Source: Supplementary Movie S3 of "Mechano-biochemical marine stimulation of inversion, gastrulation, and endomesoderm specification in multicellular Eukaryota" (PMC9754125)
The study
The authors expose sea anemone embryos and colonies of the choanoflagellate Choanoeca flexa to water movement imitating soft shoreline waves, and test how the multicellular sheets respond. A C. flexa colony is a curved, open, one-cell-thick sheet held together by contacts between collar microvilli; at rest the flagella line the inside of the curve. Light-to-dark changes are already known to alter its curvature, so the strain used here carries only bacteria that cannot make retinal, and light is kept constant.

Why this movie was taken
It shows a colony after stimulation, for comparison with unstimulated and drug-treated colonies. Rice-grain cultures were shaken in their flask for 2 min at 105 rpm, reversing direction every 2.5 s. This colony received no drug. Transmitted light, greyscale, single panel, no fluorescent marker. The observation area was repositioned several times during filming. Frame interval and scale are not given.

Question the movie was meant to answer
After the flow, what are the colony's shape, flagellar orientation and behaviour?

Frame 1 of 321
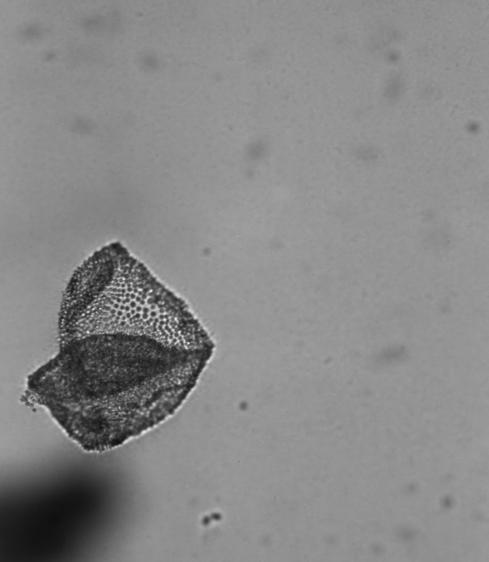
The subject is a *Choanoeca flexa* colony, a single-layered sheet of choanoflagellate cells. Each cell has one flagellum ringed by a collar of microvilli, and linked collars hold neighbours together without a shared matrix. In other work, relaxed colonies curve with their flagella inside, drawing water through the collars and trapping bacteria. On sudden darkness, actomyosin contraction at the cell apices turns the sheet flagella-out, a form that swims better and feeds less well. That response needs bacterially supplied retinal, so its absence here, with constant light, leaves the shaking flow as the intended trigger. The test is whether mechanical force reaches a similar contractile response.

After the flow, this undrugged colony is a coherent but strongly bent sheet, so its collar contacts have largely held. Where the layer faces us, individual cell bodies form a regular, spaced mosaic; where it folds, turns edge-on or overlaps itself, cells superimpose into dense bands. The angular outline and apparent pocket show that curvature varies across the sheet. Cell bodies stud the margin, but I cannot resolve flagella, so whether they point in or out remains open. One still also cannot show swimming, and without a pre-flow view the bending cannot yet be credited to the flow.

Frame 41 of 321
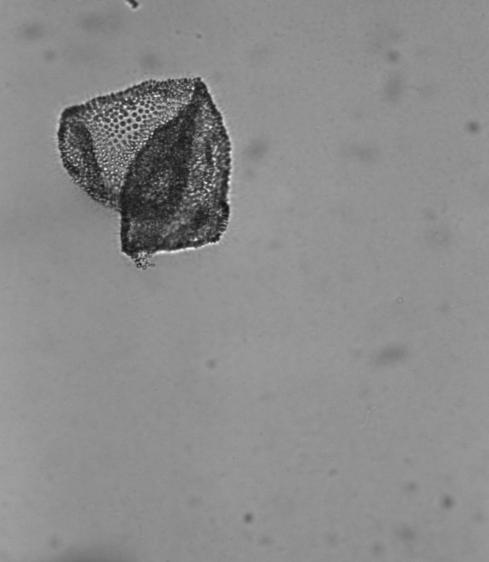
The colony is swimming as one body, travelling more than its own width while turning by roughly 55°. The only apparent stage shift comes early; after that, debris in the field stays put while the colony keeps advancing, which argues for self-propulsion over stage movement, though a gentle current is not fully excluded. Its path bends in the same sense as its rotation, and its progress slows in the later part. Probably the many flagella beat without tight coordination, and the lopsided sheet leaves a net thrust plus a torque, so it follows an arc.

The folds, side pocket and even the small tuft of cells at one corner turn together, so collar contacts transmit these forces without the sheet coming apart. The modest changes in outline fit tilting and refocusing better than active bending. Such swimming suits a flagella-out colony, but flagella remain unresolved and a relaxed colony may also move, so inversion is suggested rather than shown.

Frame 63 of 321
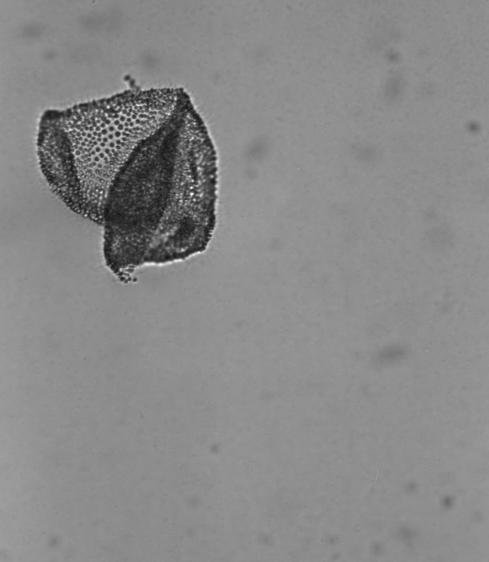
The colony keeps swimming as one unit, but it now glides almost straight instead of turning. Relative to loose particles it advances by a little under half its width, while the line from its sharp corner to the cell tuft barely rotates. Thrust therefore persists while the turning torque has nearly vanished, probably because colony tilt or the balance of flagellar beating changed.

Its apparent retreat at the end is a stage shift, since the loose particles jump even farther the same way. This refines the earlier argument: the blurs that ignored the shift are on the optics, but the particles that moved with it had been stationary beforehand, strengthening the case for self-propulsion. The advance also brings the colony's leading edge up to a small particle chain, with no sign of capture yet.

The main folds persist, so there is no large-scale inversion. The margin beside the tuft becomes notched, through tilt or slight local bending. Flagellar orientation remains unresolved, even as focus passes through another level.

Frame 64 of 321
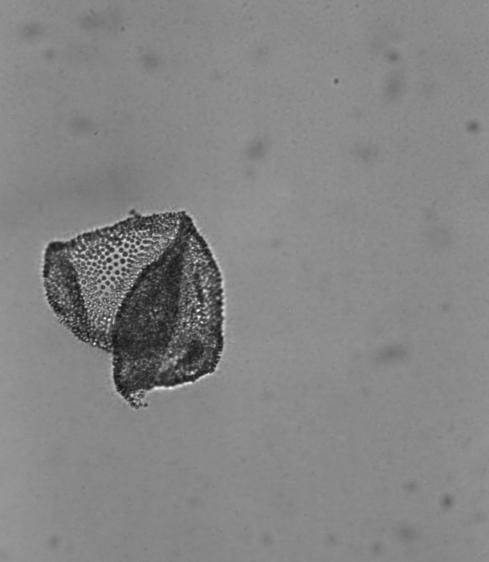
The colony holds its bent shape and makes only a small forward advance over this single frame. Nearly all of its large displacement is the stage repositioning continuing, since the small particle chain ahead of it jumps the same way and slightly farther. The difference between the two jumps closes the remaining gap, so the leading margin now meets or overlaps the chain. That fits continued flagella-driven swimming, but one interval during a stage move is weak evidence for speed. Contact is not capture: the chain could lie at another depth or simply be pushed along.

The folds, side pocket and cell tuft shift together with only a few degrees of turning, and cells in the face-on mosaic keep their spacing. The sheet therefore shows no new contraction or inversion here, though a curvature set before filming could persist. Flagella remain unresolved.

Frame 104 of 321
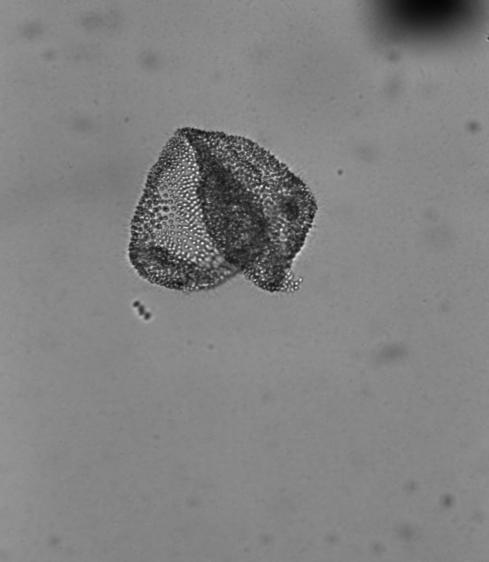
The colony keeps swimming as a unit and turning torque returns in the same sense as its first arc: relative to stationary particles it advances by about its own width and rotates by about 50°. After an early stage repositioning, those particles hold still while the colony progresses at a fairly even pace, which strengthens the case for flagella-driven motion and makes passive drift unlikely. Thrust therefore seems steadier than torque, which probably varies as the asymmetric sheet tilts.

The particle chain that the leading margin met now reappears behind the colony, in almost the same place relative to another free particle. The colony thus passed above or below it without capturing or pushing it, settling the earlier ambiguity.

The main fold and side pocket persist, while the mosaic narrows and its cells change contrast, probably through tilt and focus. As focus sharpens on the rounded corner beyond the tuft, fine straight hairs stand out from the margin into the water. They are probably flagella, possibly with collars, and they face outward there, which favours a flagella-out state. Elsewhere orientation remains unresolved, and no inversion occurs here.

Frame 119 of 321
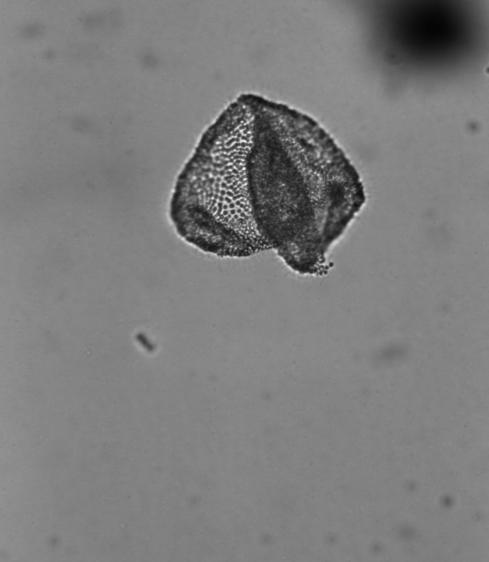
The colony keeps swimming steadily, but its turning reverses. Measured against the stationary particle chain now trailing behind it, the colony advances by nearly 40% of its width. The rotation of the previous stretch dies away by about frame 110, and from about frame 113 the colony turns the other way, ending about 12° round in the new sense. The reversal begins a few frames before a late stage repositioning, so that move cannot have started it, although stirred water could add to it. Even progress with reversing rotation fits flagellar thrust acting on a lopsided sheet whose torque shifts, probably with tilt.

The bend holds throughout: the two lobes, the dense lens where layers overlap, and the tuft turn together, with no flattening or inversion. The face-on cells now appear as dark bodies ringed by bright gaps, but this reversal appears early and the free particles blur with it, so it reflects refocusing rather than apical contraction. The leading corner also passes over a small free particle without evident capture. The outward hairs seen at frame 104 are lost in this focus, so flagellar orientation gains no new evidence.

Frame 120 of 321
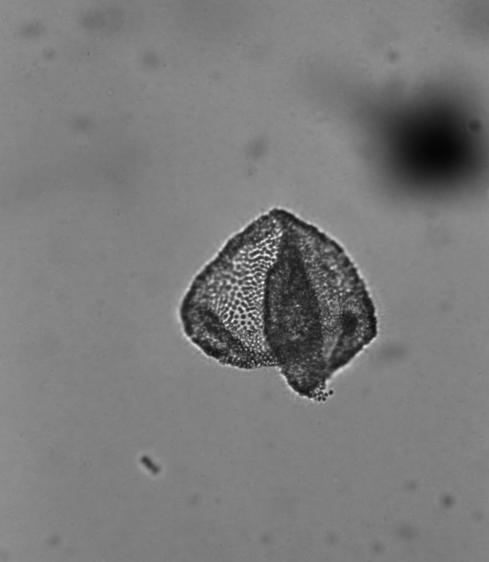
The colony continues the turn it began before the stage moved, rotating about 10° more while advancing about 5% of its width relative to the stationary particle chain. Neighbouring frames are stored in swapped pairs, so this is about three frame intervals rather than one: roughly 3.5° and 2% of a width in each. That is a smooth continuation, not a sudden spin. Most of the displacement in view is stage movement, shared by the chain.

This rate of turning is faster than the earlier average of 1° or so per frame, yet similar rates came briefly during the arc before frame 104, when the stage was still. Unequal flagellar thrust on the tilted sheet is therefore a sufficient cause, though water stirred by the stage may contribute.

The sheet turns almost rigidly: its span and apex-to-tuft distance hardly change, and the slightly narrower overlap fits tilt. Collar contacts and curvature thus hold, with no inversion and no flagella resolvable in this focus.

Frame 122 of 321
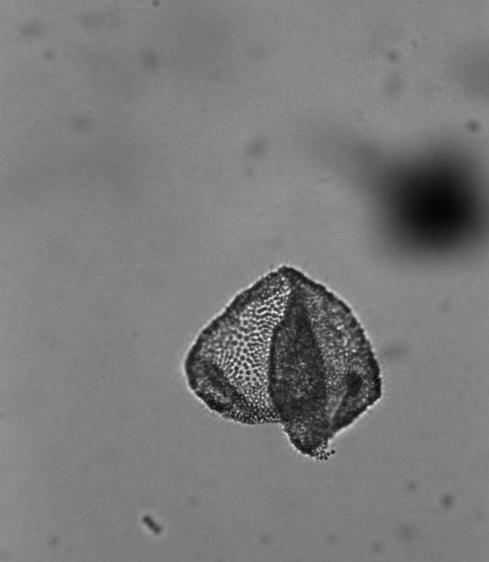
The colony keeps swimming and turning in the same sense: it gains about 2% of its width relative to the particle chain and rotates about 3°. With the swapped frames put in order, frame 122 directly follows frame 120, so this is one ordinary interval at nearly the pace and turning rate of the preceding ones. The apparent back-and-forth of the view, and of the colony with it, comes from that storage order. The stage itself travels one way, and the colony neither pauses nor rocks.

The turn is slightly slower than just before. A torque fading as the sheet tilts would do this, but so would less stirring as the stage move ends, and one interval cannot separate them.

Apex, overlap and side pocket turn together while the apex-to-tuft distance stays nearly constant. The linked collars therefore hold the curved sheet, with no visible contraction or relaxation. Flagella cannot be made out here.

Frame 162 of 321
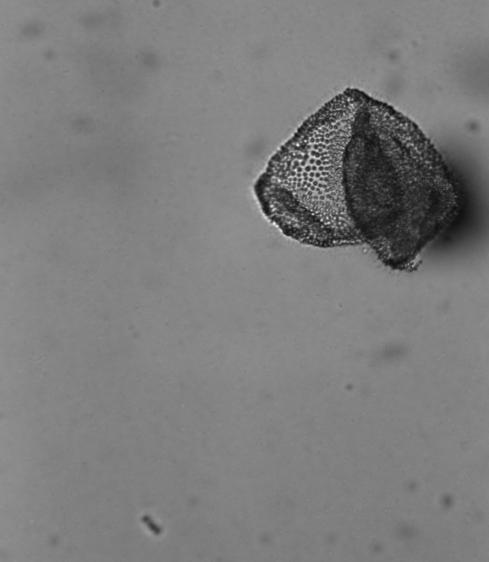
The colony speeds up, swims nearly a further body width, then abruptly almost stalls, so net forward motion is not constant even though the sheet stays bent. The particle chain stays in place throughout, so stage movement does not explain the travel. Its pace roughly doubles to about 5% of its width per frame near frame 140, then drops to about 1% or less within some eight frames. From about frame 147 to 162 it makes little net headway.

Turning also reverses again: the colony carries on for about 15° in its new sense, then swings roughly 20° back before the stall. During the stall it only rocks by several degrees each way. Because this happens without a stage move, the sheet's own changing tilt and flagellar balance can probably reverse its torque. Possible causes of the stall are opposing flagellar forces, steering out of the focal plane, or an obstruction. The stop comes as one lobe moves over or against a large dark blur, which makes a hindrance plausible, but the blur may lie outside the colony's plane, so contact is unproven.

The lobes and overlap persist. The far pocket fades, probably through tilt, focus and that shadow. No inversion is visible, and flagellar orientation remains unresolved.

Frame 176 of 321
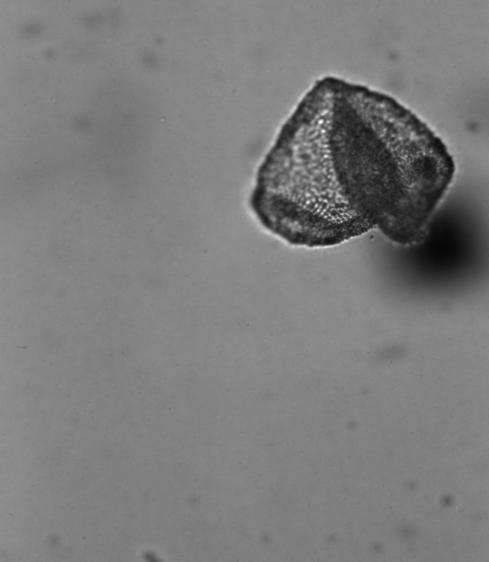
The colony has come out of its stall: relative to the particle chain it advances by roughly a quarter of its width, apex first, and turns about 14° in the same sense as just before the stall. The recovery is gradual. It settles to about 2% of its width and 1–2° per frame before a late stage repositioning, and neither pace nor turning jumps as that move begins. The flagella therefore still supply thrust, so the stall was a temporary balance of forces or a brief hindrance rather than a loss of motility.

The dark blur shifts with the chain during the stage move, so it is probably an object in the sample, well out of focus. The nearby lobe slides off it without visible snagging, which weakens obstruction but does not exclude it.

As that shadow clears, the far pocket reappears as a compact dark spot, supporting tilt, focus and shading as the cause of its fading. The mosaic's contrast reverses while the chain also blurs, so this is refocusing. Before that, a faint fringe outside the margin beside the tuft could be flagella or collars, but I cannot tell which. The bend persists without inversion.

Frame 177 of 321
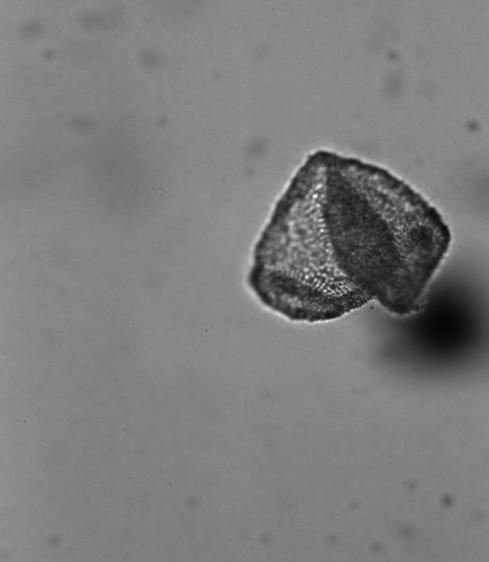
The colony holds its bent form and swims on slowly: the large jump is almost all stage repositioning, shared by small free particles and the out-of-focus dark object. Relative to them, the colony gains only about 2 to 3% of its width, roughly apex first, and turns perhaps 2 to 3°. Both values are near the limit of measurement, but they match the gentle advance and turning since the stall ended, so they fit flagellar thrust continuing. The stage travels fast here without any extra spin of the colony, so stirring by the stage need not be strong.

The lower lobe opens a slightly wider gap from the dark object and keeps its rounded outline. Nothing stretches or trails behind, which further weakens the idea that it was snagged there.

The apex, overlap and notch keep their arrangement and the mosaic its spacing, so linked collars still hold the sheet's curvature, with no inversion or visible contraction. Flagella remain unresolved.

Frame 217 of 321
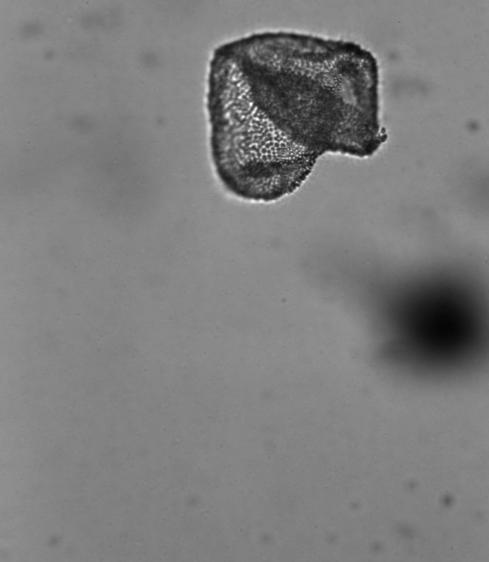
The colony swims clear of the out-of-focus object at a fairly steady pace. It advances about two thirds of its width, with the apex and its adjoining edge leading, while the object and small free particles stay fixed. This travel is therefore the colony's own, probably driven by flagellar thrust. It also turns smoothly by about 30° without a stage move, which supports a persistent torque from the lopsided sheet. The lobe separates without stretching and the object does not follow, so even if they touched, any contact was not a lasting tether.

The apex-to-tuft distance stays nearly constant, so linked collars still hold the sheet together. The notch deepens, the overlap loses its clean lens shape, and the far pocket changes from a compact dark spot to a pale oval with a dark rim. Gradual tilt could produce all three, although slight local bending is possible. The mosaic sharpens with focus. The sheet does not invert, and flagella remain unresolved.

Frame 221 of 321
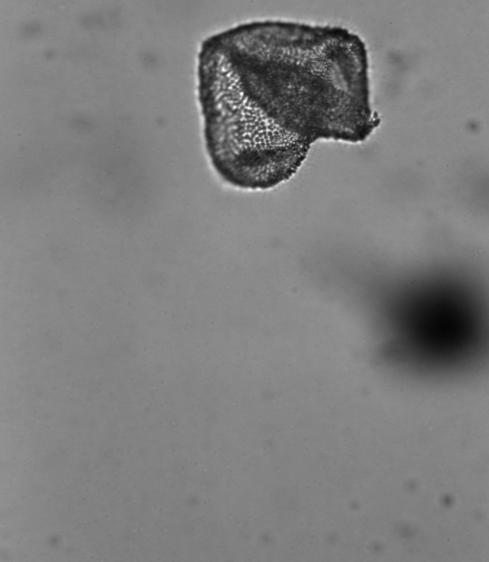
The colony keeps swimming apex-first at about its recent pace. It gains close to a tenth of its width while the out-of-focus object and several free particles hold their places, and the apex-to-tuft line turns about 3°, so thrust and a weak torque persist.

Stored frame order makes the colony seem to step backward twice, but a tiny speck behind it, moving on a different heading, reverses in the same frames. Neither a stage jerk nor reversed flagellar thrust explains that well; the swapped frame pairs do, since re-sorting gives both smooth paths. The beat and thrust of the flagella need not have reversed.

The speck could be a swimming bacterium or a particle carried by flow. The pale pocket narrows slightly, probably as the sheet tilts, while notch, overlap and mosaic persist. I see no inversion, and flagella remain unresolved.

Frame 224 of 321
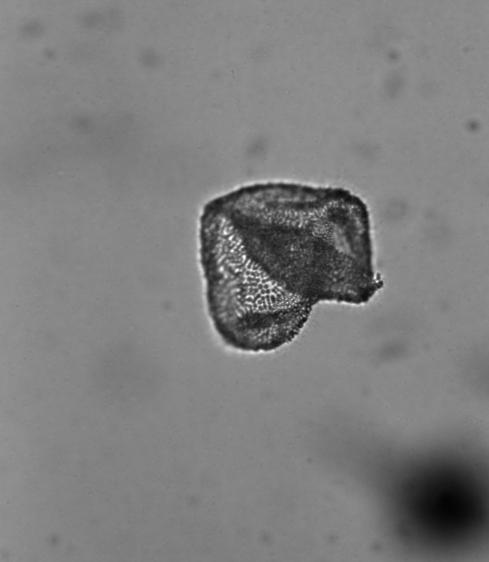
The colony keeps swimming with the long edge beside its apex leading. Although it appears to drop back by about a body width, the out-of-focus object and small free particles move the same way and slightly farther, so this is stage repositioning. Relative to them the colony gains roughly a tenth of its width, probably through continued flagellar thrust. The apex-to-tuft line turns by no more than about 1°, so this large stage move did not measurably spin the sheet.

As stored, the view jumps, returns to its earlier position and jumps again. Swapping the middle two frames makes both the stage travel and the colony's advance progress in one direction, so this too is a swapped pair and the colony itself never backs up.

The notch, overlap, pale pocket and mosaic persist, so linked collars still hold the bend, with no inversion or visible contraction. Flagella remain unresolved.

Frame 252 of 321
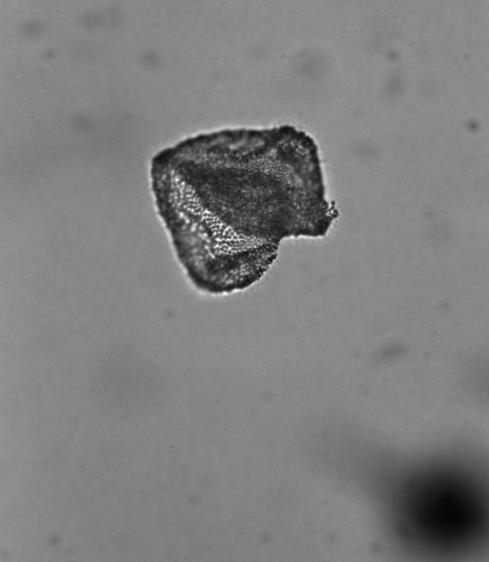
The colony swims on by about a third of its width, but it steers and then slows. Small free particles and the out-of-focus object hold their places, so this is the colony's own motion. It first moves with the long edge beside its apex leading. Its path then swings toward the apex as speed falls to roughly half or less. The path bends far more than the body turns, since the apex-to-tuft line rotates only about 5°, so the direction of net flagellar thrust probably shifts relative to the sheet.

A gradual roll could do this: the overlap broadens across the face-on mosaic, the pale pocket narrows and dims, and the edge from apex to lower lobe swings about 12°, while apex-to-tuft distance stays almost constant. Slight local bending is possible, but no inversion occurs.

A blurred body seems to pass the colony's flank and move ahead; whether it swims or is carried by flagellar flow is unclear. Flagella remain unresolved.

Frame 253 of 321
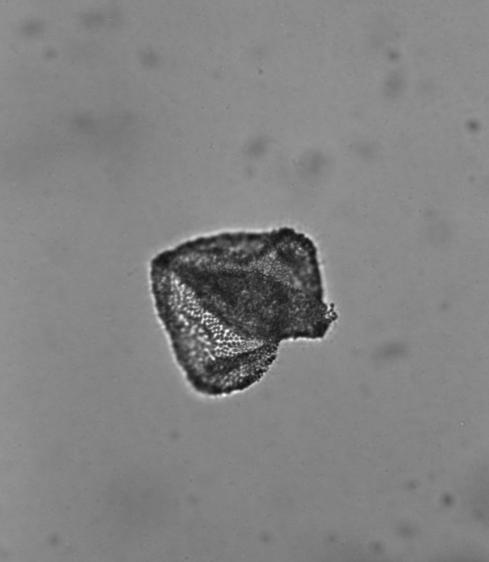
The colony picks up speed again while holding its bend. Its drop of about half a body width is stage repositioning, but small free particles that had been stationary drop farther, so the colony gains about 10% of its width on them, with the long edge beside its apex leading. With swapped frames put in order, about three intervals separate these views, giving roughly 3% of a width in each, well above the slow crawl just before. The blurred body nearby hides this, because it moves ahead on its own path beside the colony. Flagellar thrust has probably recovered, though water moved by the stage could help at this moment. The apex-to-tuft line turns by no more than about 1°, so the stage move did not visibly spin the sheet.

The interior changes more than the outline: the pale pocket loses its oval form, while a patch of finely spaced cells between it and the tuft becomes clearer. A slight continuation of the roll or a small focus change could explain this without active bending. The notch, overlap and larger face-on mosaic persist, so linked collars still maintain the curvature. There is no inversion or visible contraction, and flagella remain unresolved.

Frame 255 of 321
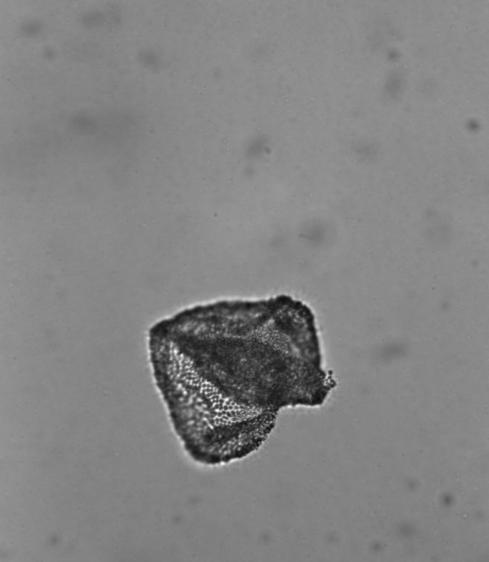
The colony swims on in its bent form at its regained pace: relative to a small free particle that shares the stage movement, it gains about 7% of its width, mainly with the long edge beside its apex leading. That is again roughly 3 to 4% per interval, so the faster swimming is sustained and fits continuing flagellar thrust. The blurred body ahead keeps its own path and is no guide to speed.

As stored, the view jumps back, the large out-of-focus object reappears, and then the view drops by more than half a body width. This is another swapped pair; in order, the stage travels one way and the colony advances steadily.

The apex-to-tuft line barely turns, while notch, overlap and mosaic persist, so the linked collars hold the curvature. A faint fringe outside the rounded corner beyond the tuft may be outward-facing flagella or collars, but I cannot tell which; no inversion is visible.

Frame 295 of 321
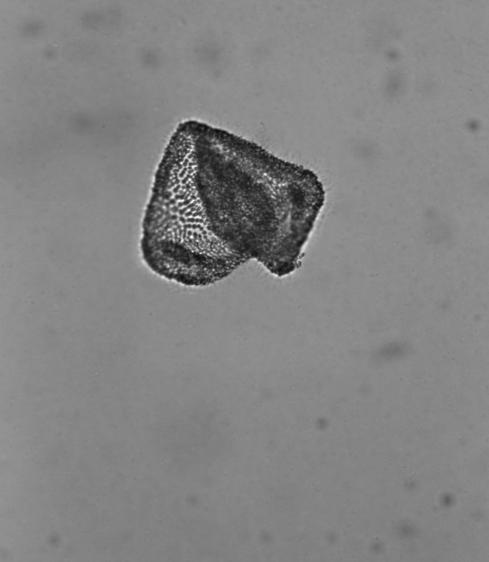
The colony pivots strongly while swimming, then its torque reverses. It turns about 55° by frame 282 with its apex swinging into the lead, then back about 20°. It does not pause to pivot: it gains about a third of its width by frame 268 while turning up to 4° per frame, and about three quarters more by frame 295, measured against small particles. The stage is still from about frame 261, through most of the turn and all of the reversal, so stirred water cannot explain them. Flagellar thrust apparently persists at a nearly constant pace while torque shifts with the sheet's tilt.

The nearby blurred body moves ahead on its own path, swimming or carried by flow.

The overlap again forms a clean dark lens, the far pocket again looks dark, and a dark fold shows in the lower lobe. Apex-to-tuft distance stays within several percent. Return of an earlier look favours tilt and focus over active bending. As focus sharpens near frame 293, fine straight hairs again point outward from the rounded corner beyond the tuft, as at frame 104, which favours flagella facing out there. The linked collars hold the curvature, and I see no inversion.

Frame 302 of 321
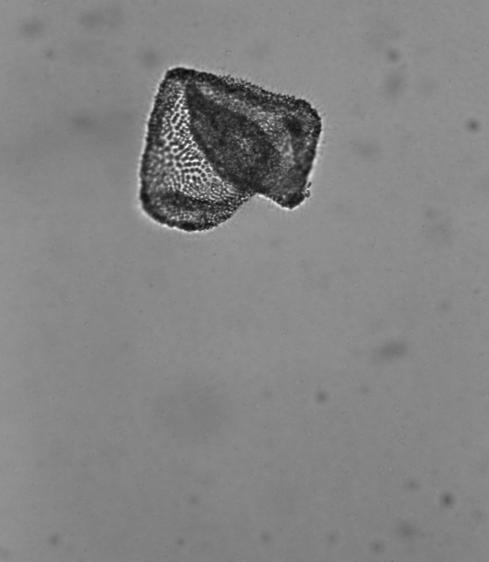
The colony keeps swimming with the long edge beside its apex leading, and it turns smoothly by about 9°. It gains roughly 15% of its width relative to a small free particle. About half of its apparent travel is stage repositioning near the end, which that particle shares. Most of the turn comes before that move, so unequal flagellar thrust on the tilted sheet is a likelier cause than stirred water. A brief backward step early on again fits misordered frames.

Short, fine projections become clearer along the leading edge. They could be outward-facing collars or flagella, and together with the straight hairs at the rounded corner near frame 293 they extend the hint of a flagella-out state to another part of the margin. Here, though, knobbly cell bodies coming into focus could look similar.

The dark fold in the lower lobe becomes more diffuse, while the apex-to-tuft distance changes by only a few percent and the overlap and notch persist. Tilt and focus explain this better than contraction; the linked collars still hold the bend, and no inversion occurs.

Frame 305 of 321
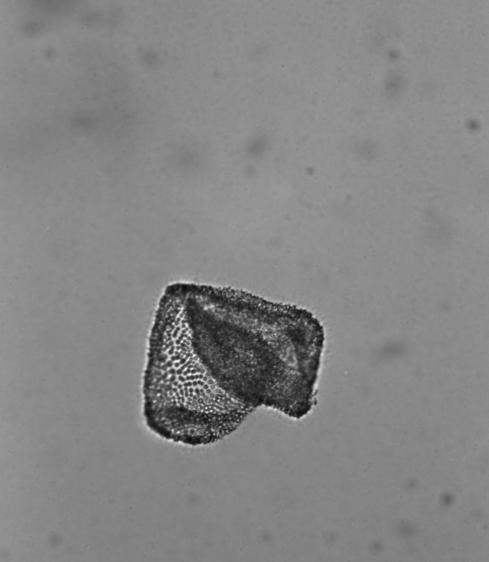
The colony keeps swimming with the long edge beside its apex leading. Its large backward jump is stage repositioning, because small free particles move the same way and farther. Relative to them the colony gains roughly a tenth of its width and turns about 3°, consistent with continued flagellar thrust and a weak torque. Swapping the two middle frames again turns an apparent back-and-forth into one-way stage travel and a steady advance.

Faint, straight hairs project from the rounded corner beyond the tuft in those middle frames, and the leading edge bears a finer fringe. Hairs fit outward-facing flagella better than the knobbly cell bodies I allowed for at frame 302, so they strengthen the flagella-out reading. They are near the limit of resolution and local, and do not settle orientation across the sheet.

Cells along the leading edge and lower lobe become more distinct while the far pocket softens, probably through focus and slight tilt. Overlap and notch persist, so the linked collars hold the bend without visible inversion.

